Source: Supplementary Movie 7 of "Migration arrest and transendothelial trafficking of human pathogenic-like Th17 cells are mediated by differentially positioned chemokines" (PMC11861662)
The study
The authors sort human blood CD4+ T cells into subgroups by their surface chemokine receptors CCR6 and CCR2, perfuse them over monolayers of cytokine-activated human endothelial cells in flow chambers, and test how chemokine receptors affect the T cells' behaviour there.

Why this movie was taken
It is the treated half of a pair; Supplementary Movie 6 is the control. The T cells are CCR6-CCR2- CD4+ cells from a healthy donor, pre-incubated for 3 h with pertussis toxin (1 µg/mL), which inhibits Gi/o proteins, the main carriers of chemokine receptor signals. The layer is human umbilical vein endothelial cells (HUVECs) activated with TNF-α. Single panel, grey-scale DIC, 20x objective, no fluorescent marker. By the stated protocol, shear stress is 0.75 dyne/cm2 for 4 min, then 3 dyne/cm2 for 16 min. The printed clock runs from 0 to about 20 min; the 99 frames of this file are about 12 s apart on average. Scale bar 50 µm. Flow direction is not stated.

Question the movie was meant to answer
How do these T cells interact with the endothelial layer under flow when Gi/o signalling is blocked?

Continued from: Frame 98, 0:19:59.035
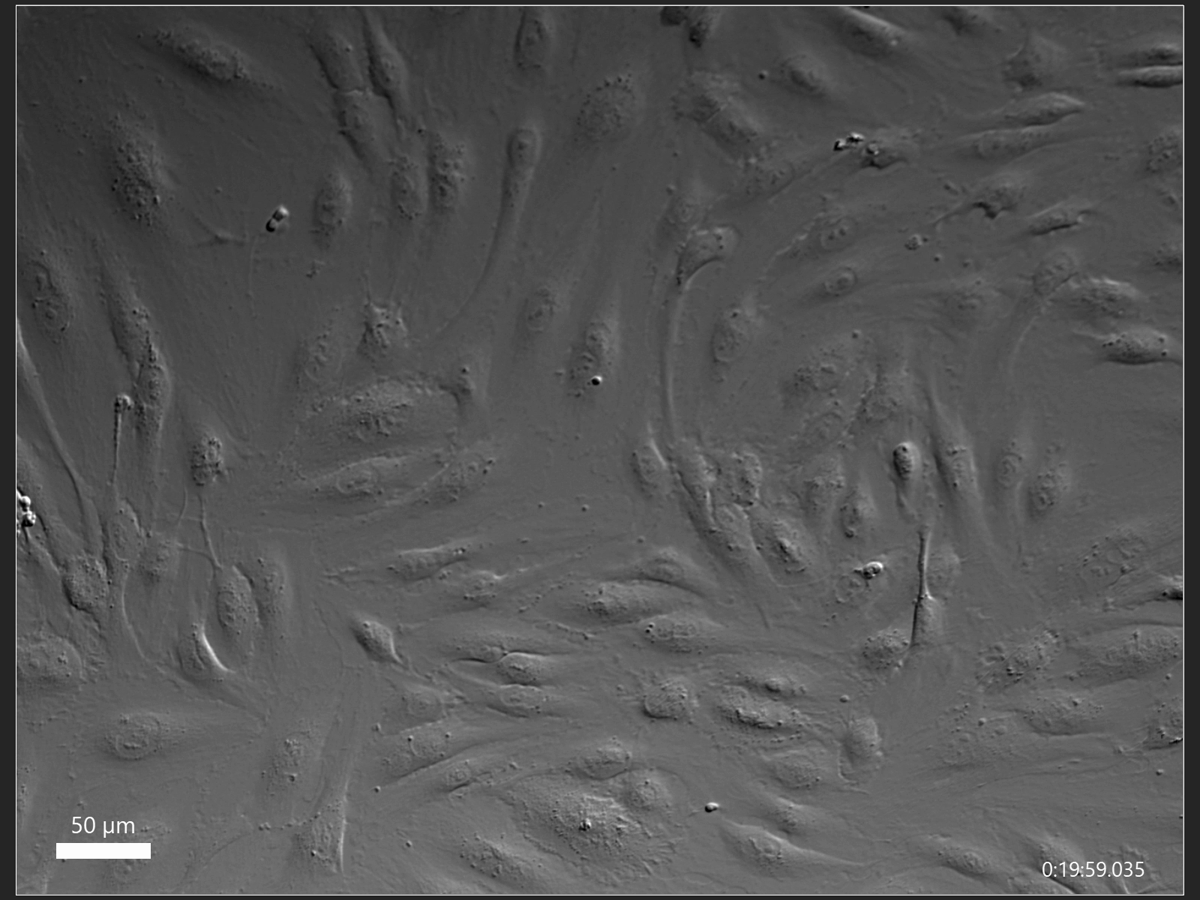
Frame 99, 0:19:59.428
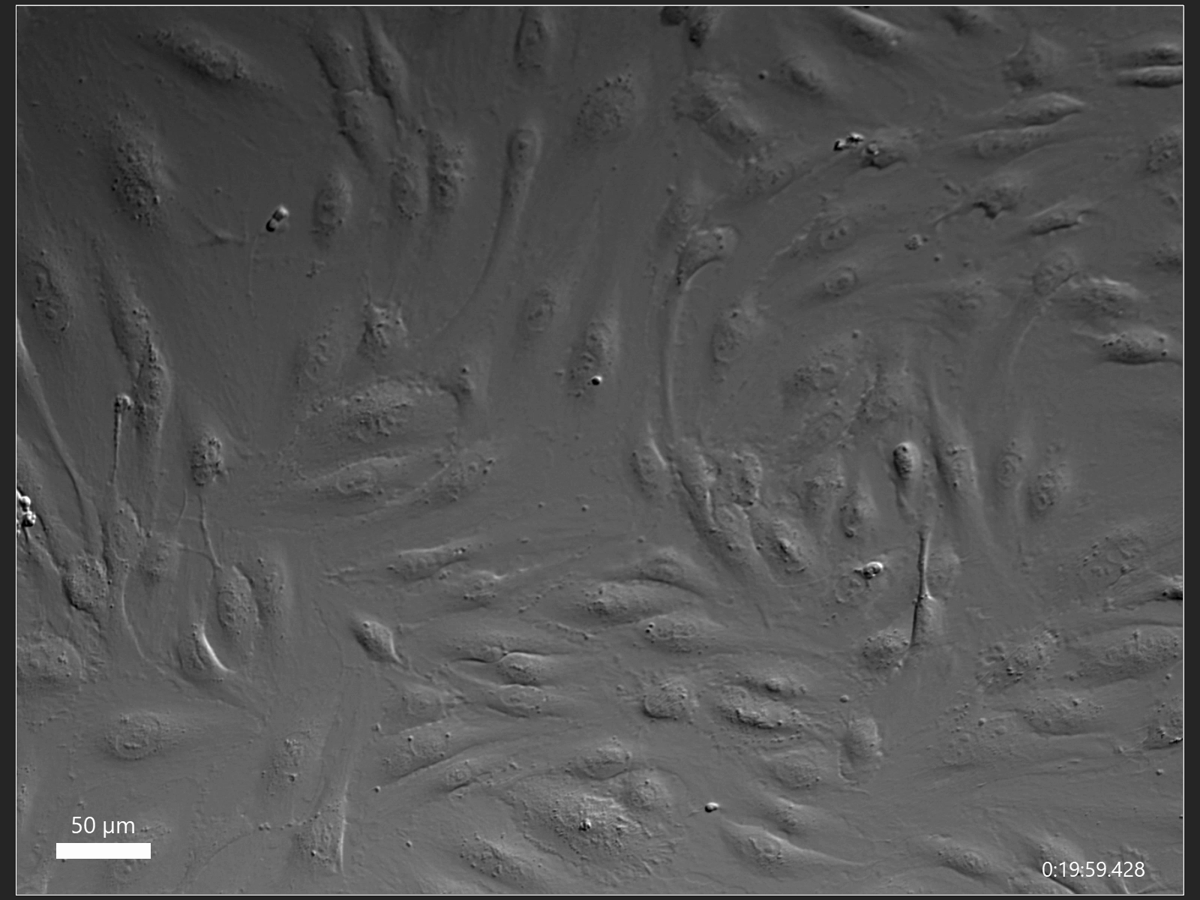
The system does not visibly change in these 0.4 s. The arrested T cell keeps its two-lobed form and its place on the HUVECs, and the monolayer stays intact. The interval is far too short to show crawling or lobe reshaping, which took tens of seconds earlier, so this stillness says nothing new about whether the cell is active.

It does help with rolling. A T cell rolling at the 1–6 µm/s seen earlier would move at most about 2 µm here, so it should appear in both frames, and none does. The endothelium therefore has no visible roller at the end, only the one exceptional adherent cell, probably held by integrin bonds. A free cell could cross much of the field in this time, and no new streak appears, so these frames cannot show how many T cells are still passing or whether toxin or high shear limits capture.

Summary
TNF-α-activated HUVECs model an inflamed vessel wall. In other work, selectins and VCAM-1 capture T cells, and chemokine receptors signalling through Gi then activate integrins for firm arrest. Here T cells pre-treated with pertussis toxin were still captured. No convincing T cells were present at 0:00, six round ones lay on the endothelium at 1:42 and eleven at 3:24. Most rolled downstream at about 0.1–2.6 µm/s, so bonds braked them without fixing them in place; even slow cells usually left.

Around the scheduled shear step at 4 min, the rollers sped up or vanished: ten cells at 3:39, six at 4:08, two at 4:37. Low-affinity integrins and greater drag would together explain this. One newcomer was held briefly (4:51–5:35). Unbound bodies still streaked past until 6:47, then almost none. A single T cell, captured by 3:24, stayed to the end. It trailed a tether-like process, slipped as that vanished, then put out projections and became two-lobed by 12:29, without sustained crawling or completed transmigration. The HUVEC layer stayed largely intact, so endothelial detachment does not explain the losses.

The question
Largely answered for this field. With Gi/o signalling blocked, these T cells still tether and roll (1:42–3:39), but almost none stabilise. Of nine round cells at 3:54, two remain at 4:37 and one after 5:35. In the paired control (Movie 6), about 14 of 16 cells present at 3:51 are still there at 5:15, and several reshape and crawl. This fits a Gi requirement for firm arrest more than for capture. In related memory CD8 T cells, the toxin spared rolling, halved arrest and abolished transmigration (PMC5869018).

One field per condition cannot show how large or repeatable the effect is, and completeness of the block is not shown. The near absence of later capture is uninformative: few cells seem to be passing after 6:47, and in that related assay T cells were loaded during the low-shear phase.

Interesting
One T cell resists drag for over 15 min, edges upstream and reshapes (4:37–19:59); its upstream lobe flattens from about 15:00 and rises again by 19:53. It may have escaped the toxin or activated its integrins without Gi, and the flattening could be a lamella or an abandoned attempt at diapedesis. Arrest is fairly certain, the cause is not, and a failing cell remains possible. Test with LFA-1 or VLA-4 blockade, a viability dye, a membrane label in z-stacks and a calcium response to chemokine.

Rolling speeds span about twentyfold under one shear (3:09). Ligand patches on the HUVECs, or receptor differences between T cells, could explain this. The spread is fairly certain, though matching cells across 15 s gaps is not. Test with faster imaging, E-selectin and VCAM-1 staining, and purified ligand surfaces.

One compact HUVEC slowly loses its sharp upper edge from about 12:30 and looks rounder by 19:53, while other HUVECs stay equally sharp. This could be junctional or cortical remodelling under raised shear, but one cell is weak evidence. Test with VE-cadherin and actin imaging, with and without flow and T cells.

